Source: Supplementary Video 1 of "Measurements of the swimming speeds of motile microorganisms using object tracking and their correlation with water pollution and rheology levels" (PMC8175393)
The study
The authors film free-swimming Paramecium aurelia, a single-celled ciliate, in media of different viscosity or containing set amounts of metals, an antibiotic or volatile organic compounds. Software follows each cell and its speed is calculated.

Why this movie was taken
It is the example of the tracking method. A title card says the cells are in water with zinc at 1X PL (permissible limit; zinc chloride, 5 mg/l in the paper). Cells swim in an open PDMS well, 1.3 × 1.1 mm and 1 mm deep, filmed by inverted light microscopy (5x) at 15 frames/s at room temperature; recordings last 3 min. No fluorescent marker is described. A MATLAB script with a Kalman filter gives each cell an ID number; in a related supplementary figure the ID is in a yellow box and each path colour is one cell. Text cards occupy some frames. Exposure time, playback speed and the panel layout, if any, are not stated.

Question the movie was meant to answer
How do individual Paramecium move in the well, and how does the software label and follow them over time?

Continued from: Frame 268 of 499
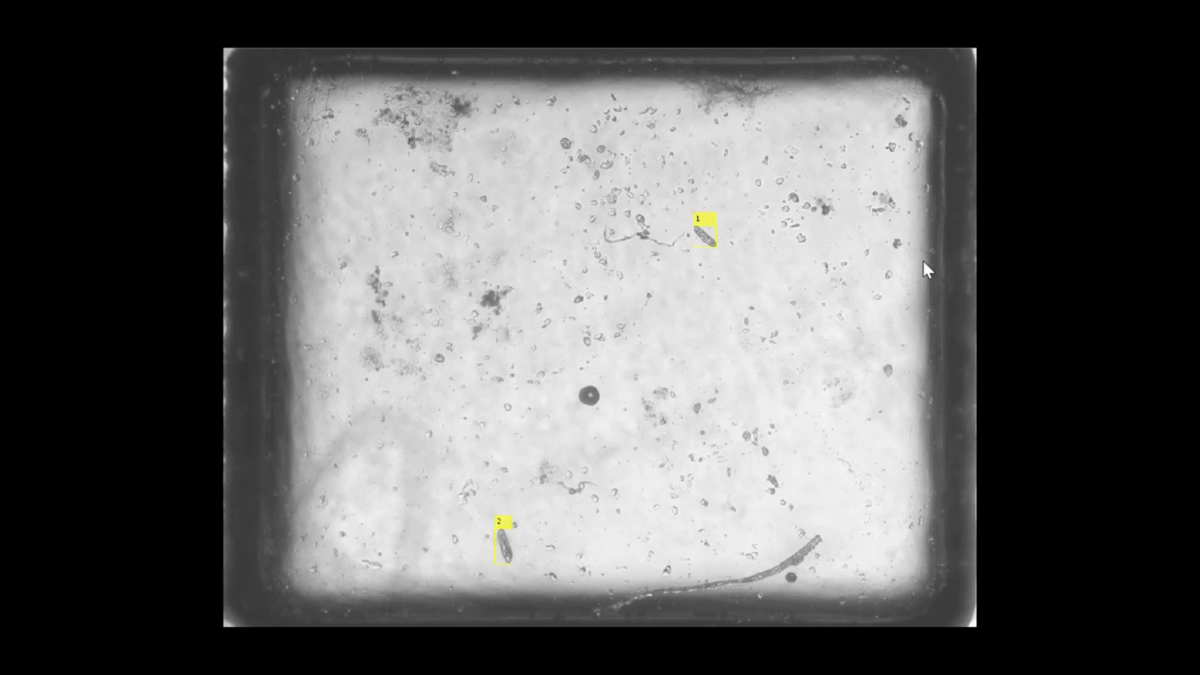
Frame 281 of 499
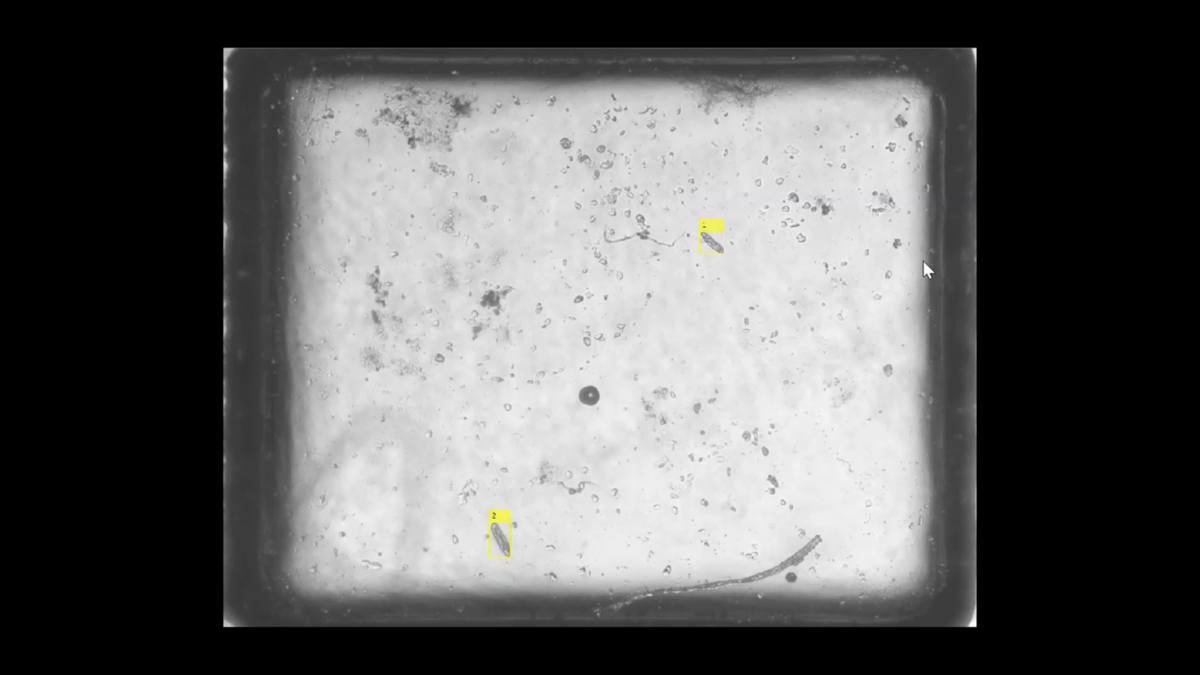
Cell 2 appears to finish its avoiding reaction and swim forward again. It swings about 10 degrees further from the particle, then advances roughly a fifth of a body length away from the wall, almost exactly along its new axis, with its front now passing beside the particle. This is the expected last step: as calcium is cleared, the cilia return to their normal beat direction and their force again becomes forward thrust. Resuming with the same end in the lead strengthens the case that this end is the front. The cell has gained a new heading for little lost ground.

Cell 1 gains another third of a body length away from the filament along a nearly constant axis, so its ciliary thrust remains coordinated and attachment looks still less likely.

Both cells are motionless early on, then move together; a playback hold explains this better than simultaneous pauses, and may also account for some earlier brief holds. Both boxes follow their cells, though cell 1's digit is unreadable at the end.

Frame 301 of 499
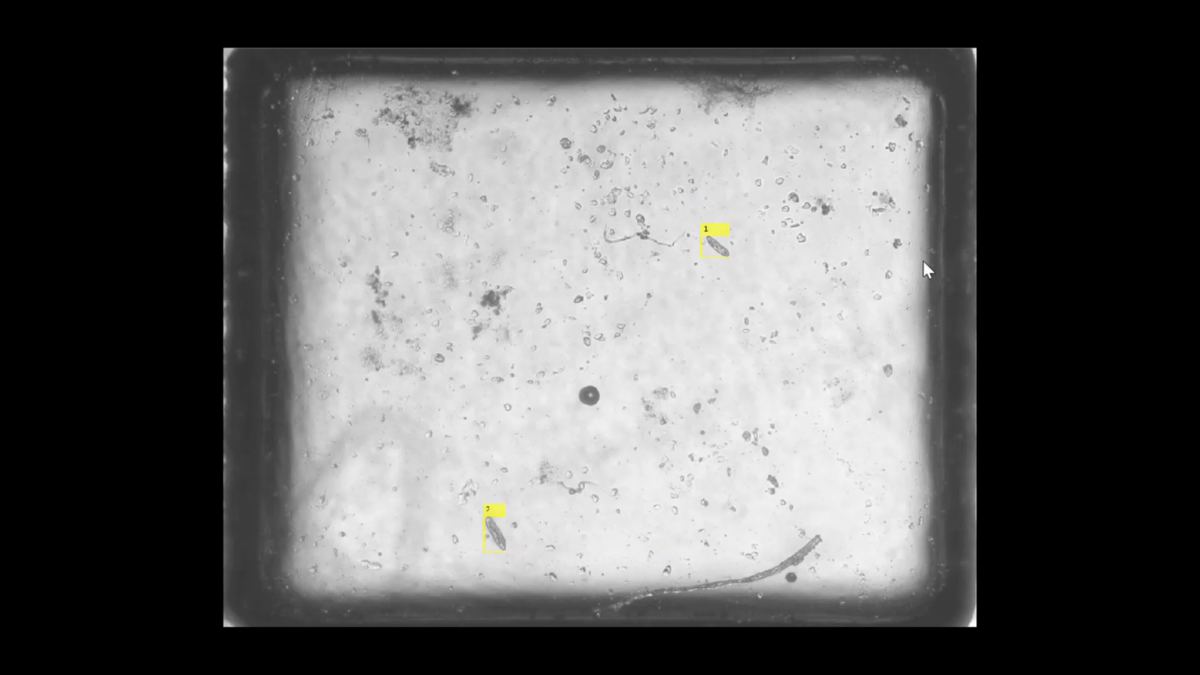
Both Paramecium keep swimming along their own axes, so coordinated ciliary thrust outlasts the turns that preceded it. Cell 2 gains about a fifth of a body length away from the wall with only a few degrees of tilt and no second reversal, which supports a completed avoiding reaction and a return to forward beating. Its flank now lies close beside another small particle without visible recoil. In other work, Paramecium's touch response is graded: contact at the front depolarises the membrane, while contact at the rear opens potassium channels and hyperpolarises it, so a mid-body brush may do little; the two may also be at different depths.

Cell 1 gains a similar fraction of its length away from the filament, holding its heading.

This longer interval shows no more fresh positions than the last one, two in each, because every image is held for several frames; the stillness of both cells at the end is such a hold. Cell 2 gains about as much as before, while cell 1 gains roughly 40% less. Over two positions that could be uneven image capture as easily as weaker beating, so it is no sign of fatigue or a zinc effect. Cell 1's ID is legible again, confirming the tracker kept it.

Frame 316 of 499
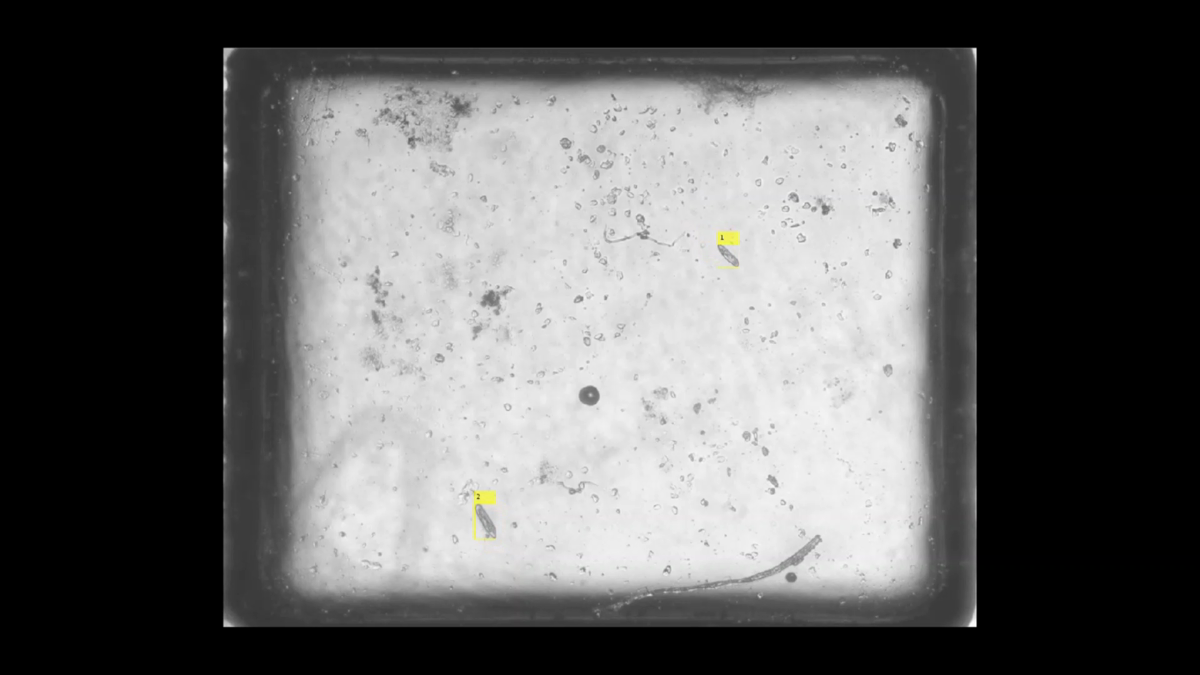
Both Paramecium are cruising, with beating along each body aligned enough to give steady axial thrust. Cell 2 gains about 0.4 of a body length away from the wall and cell 1 about half its length away from the filament. Each moves nearly along its axis, without a visible pivot. Three fresh positions are shown here against two before, which accounts for part of these larger gains. Per position both cells also advance somewhat farther, and a rise shared by two independent cells is more likely uneven image capture than a simultaneous change in ciliary output.

Cell 2's rear half now overlaps the particle that lay at its flank, with no reversal or obvious burst of speed. The simplest explanation is that they lie at different depths; weak contact behind the front is also possible. The overlap may account for the slightly uneven outline of its rear.

Its front is closing on a loose debris patch about half a body length ahead, another possible test of its touch response. Both IDs are legible and unchanged.

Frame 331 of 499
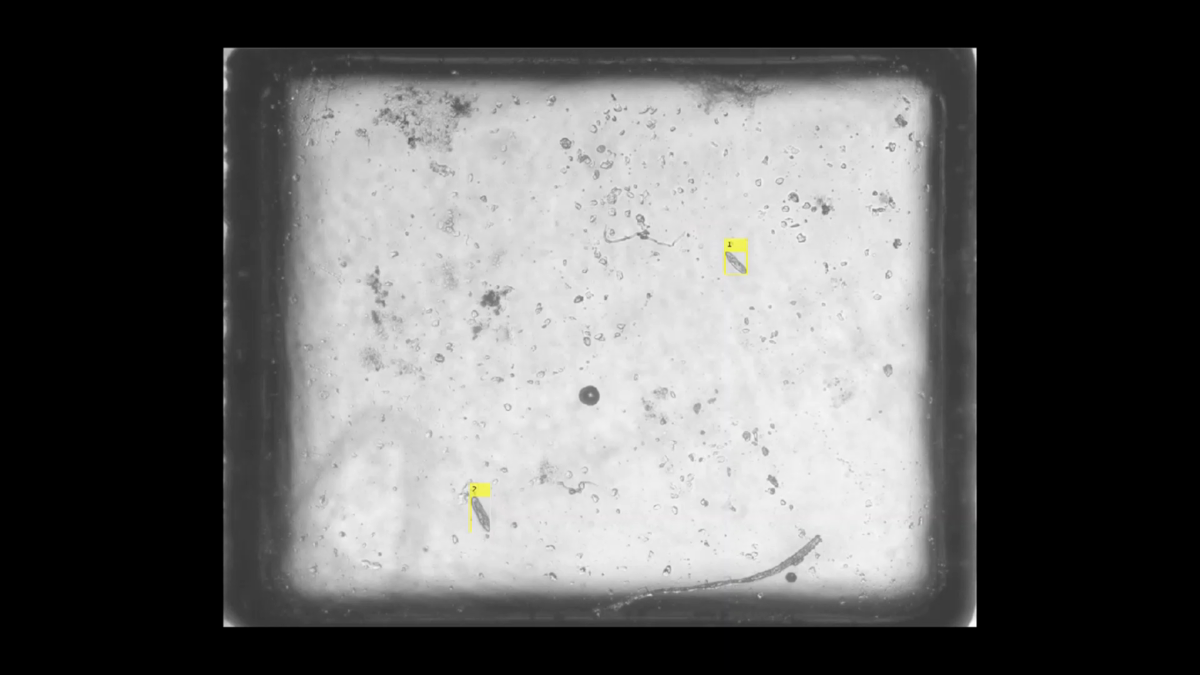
Both Paramecium keep swimming forward, but cell 2 appears to slow as it reaches the debris patch. It gains about a quarter of a body length away from the wall, mostly early, then advances less while cell 1 keeps going. A playback hold cannot explain that difference, so weaker or less axial ciliary thrust is plausible. Contact could cause it: in other work, weak front contact gives a small depolarisation that slows forward beating before any reversal. Drag near debris or motion in depth could look similar, and the shift is small. Cell 2 has not backed up, and its axis tilts by only a few degrees, so no avoiding reaction is visible. Its label partly covers the gap ahead of its front, leaving contact unproven.

Cell 1 gains over a third of its length away from the filament with its heading unchanged, so its ciliary thrust stays aligned. Both cells are still at the very end, too briefly to be called a pause. Both boxes follow their cells, although cell 2's digit is now blurred.

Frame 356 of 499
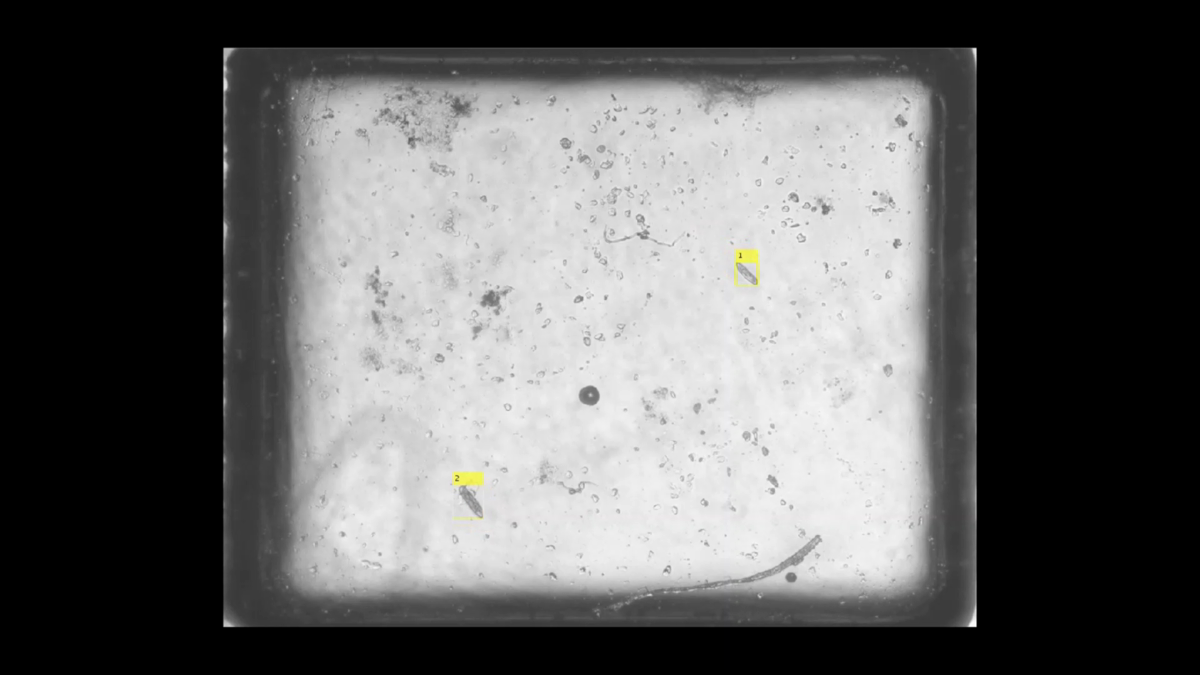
Cell 2 regains speed without backing up, so its slowing near the debris patch did not become a full avoiding reaction. It creeps forward at first while its front swings about 10 degrees toward the patch, then advances roughly a third of a body length in the last third of the interval, close to its new axis, with its front half overlapping the debris. Cell 1 moves by nearly the same amount at every fresh position throughout, so neither the creep nor the acceleration of cell 2 is a playback effect. Cell 2's cilia probably beat weakly or unevenly for a while, giving a small turn, and then their thrust became axial again. Light contact that depolarised the front too little to reverse the cilia would fit, since in other work a weak stimulus can cause a gentle reorientation with no backward swimming (PMC8208649); so would passing at another depth after a spontaneous slowdown.

Cell 1 gains about half its length away from the filament on an unchanged heading, its thrust steady while its neighbour's varies. Both cells keep their IDs.

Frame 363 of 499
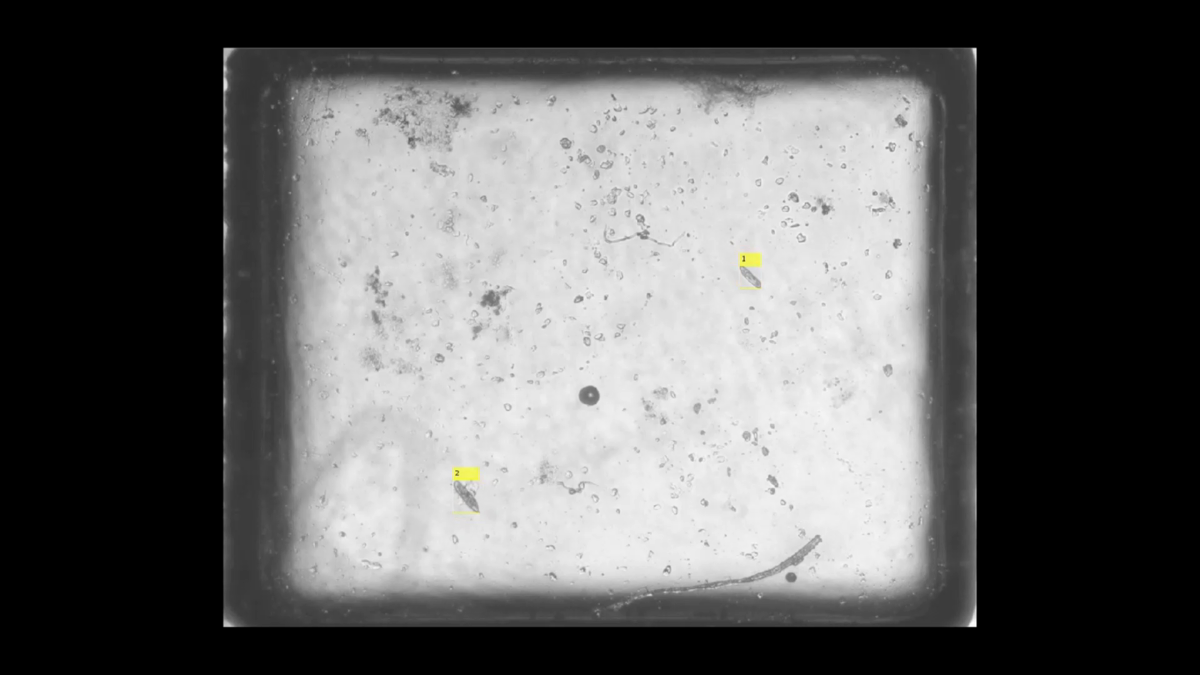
Both Paramecium are still swimming forward on aligned ciliary thrust, and cell 2's recovery near the debris is holding. It gains about a fifth of a body length farther from the wall, close to its long axis and with only a few degrees of further turn toward the patch. Its front half still overlaps the debris, but it neither backs up nor pivots. Continued forward travel makes a delayed calcium-driven reversal less likely, and fits either a touch too weak to trigger one or a difference in depth.

Cell 1 gains about a sixth of its shorter body length away from the filament on an unchanged heading.

Both cells are motionless for most of the interval and then advance together. That is best read as a playback hold rather than two cilia-driven pauses, so only comparison of the cells is informative here: cell 2 covers about one and a half times the distance of cell 1, so its thrust has more than recovered. Both IDs are unchanged.

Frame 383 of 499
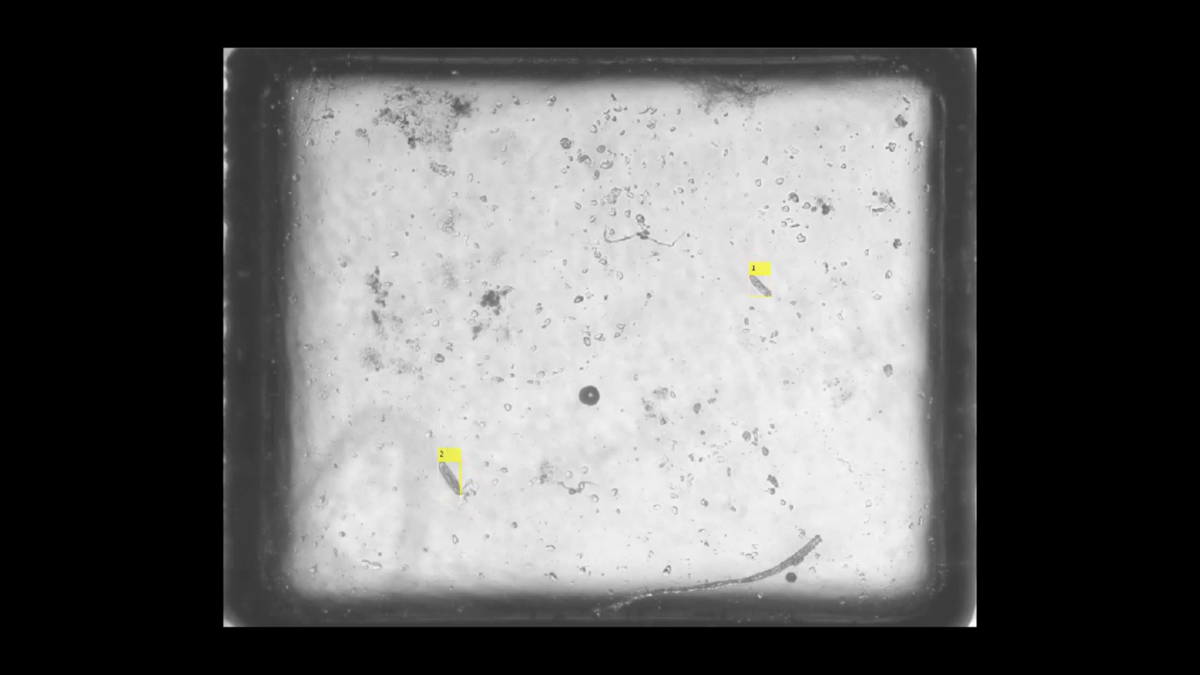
Cell 2 is leaving the debris on strong forward ciliary thrust without a reversal. It gains nearly 0.7 of a body length farther from the wall in similar steps, close to its long axis, while that axis swings back by about 5-10 degrees. Per fresh position it now travels about one and a half times as far as when it was approaching the patch, while cell 1 does not speed up, so this is a real gain in net propulsion rather than a playback effect. Its apparent length is unchanged, so levelling out from a tilt is not an obvious explanation. Rear contact can hyperpolarise Paramecium and make it beat up to twice as fast (PMC8208649), and the patch now lies beside its rear; but the cell had already accelerated while its front overlapped the debris, so rear contact alone does not explain the gain. The patch has not been dragged along, which favours a light brush or another depth.

Cell 1 gains about half its length away from the filament on a nearly unchanged heading. Its last step is shorter while cell 2 keeps its pace, so thrust may have eased or the cell tilted in depth, though the shift is small. The two swim in nearly opposite directions among debris that mostly stays put, with only a few loose particles creeping more slowly, further evidence for self-propulsion rather than uniform drift. Zinc has not abolished coordinated beating in either cell, and the tracker keeps both IDs.

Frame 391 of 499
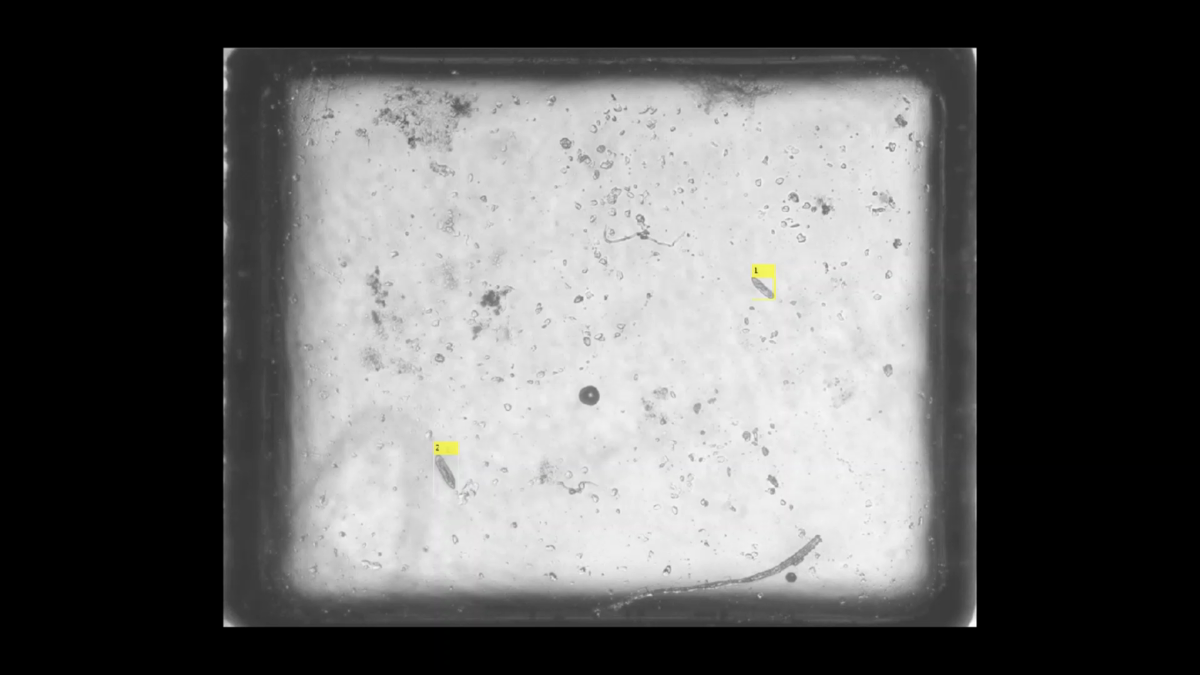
Cell 2 keeps swimming on strong axial ciliary thrust. It gains about a fifth of a body length farther from the wall, close to its long axis, at nearly its previous raised rate and with almost no turn. Its rear is now coming clear of the debris patch, which stays put. The end of the encounter brings no reversal and no further acceleration; the faster swimming that began while its front overlapped the patch simply continues. A lasting hyperpolarisation after contact could sustain faster beating, but a spontaneous change would look the same, and neither membrane potential nor touch is visible.

Cell 1 holds its heading away from the filament but gains only about a tenth of its length, so it now lags well behind cell 2. This extends its earlier shorter step and suggests slightly weaker or less axial thrust. Its apparent length has not shortened, so tilting in depth looks less likely, although a difference this small is near the limit of measurement. With cell 2 unaffected in the same zinc medium, cell 1's easing cannot be credited to the metal. Both boxes still follow their cells.

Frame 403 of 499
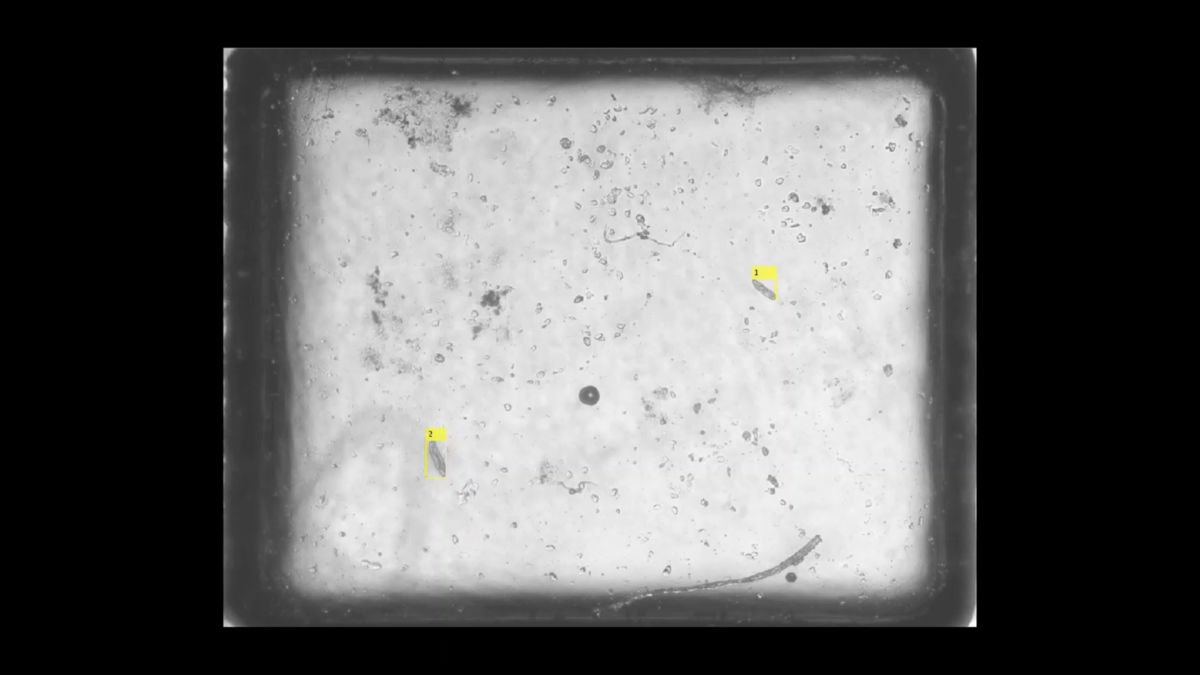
Cell 1 has nearly stopped while cell 2 keeps cruising, so the cells now differ clearly in net ciliary output within the same zinc medium. Cell 1 advances less than a tenth of its length at first, then hardly moves, tilting by at most a few degrees. Cell 2's continued movement rules out a playback hold and makes the easing I called borderline more convincing. A small loose particle lies just ahead of cell 1's leading end, about a quarter of a body length away, and has shifted slightly in the cell's direction of travel, perhaps pushed by its own flow. No contact is visible, though the cilia that could touch it are not resolved. Contact or a small spontaneous depolarisation could have weakened forward beating without reversing it; settling on the well floor would also fit. The cell has not clearly backed up or pivoted.

Cell 2 gains over 0.4 of a body length farther from the wall at its raised pace, turning smoothly by 5-10 degrees. Its rear is now clear of the debris, still without a reversal. Its front is nearing another small particle, but the label hides whether they touch. Both IDs persist through this contrast.

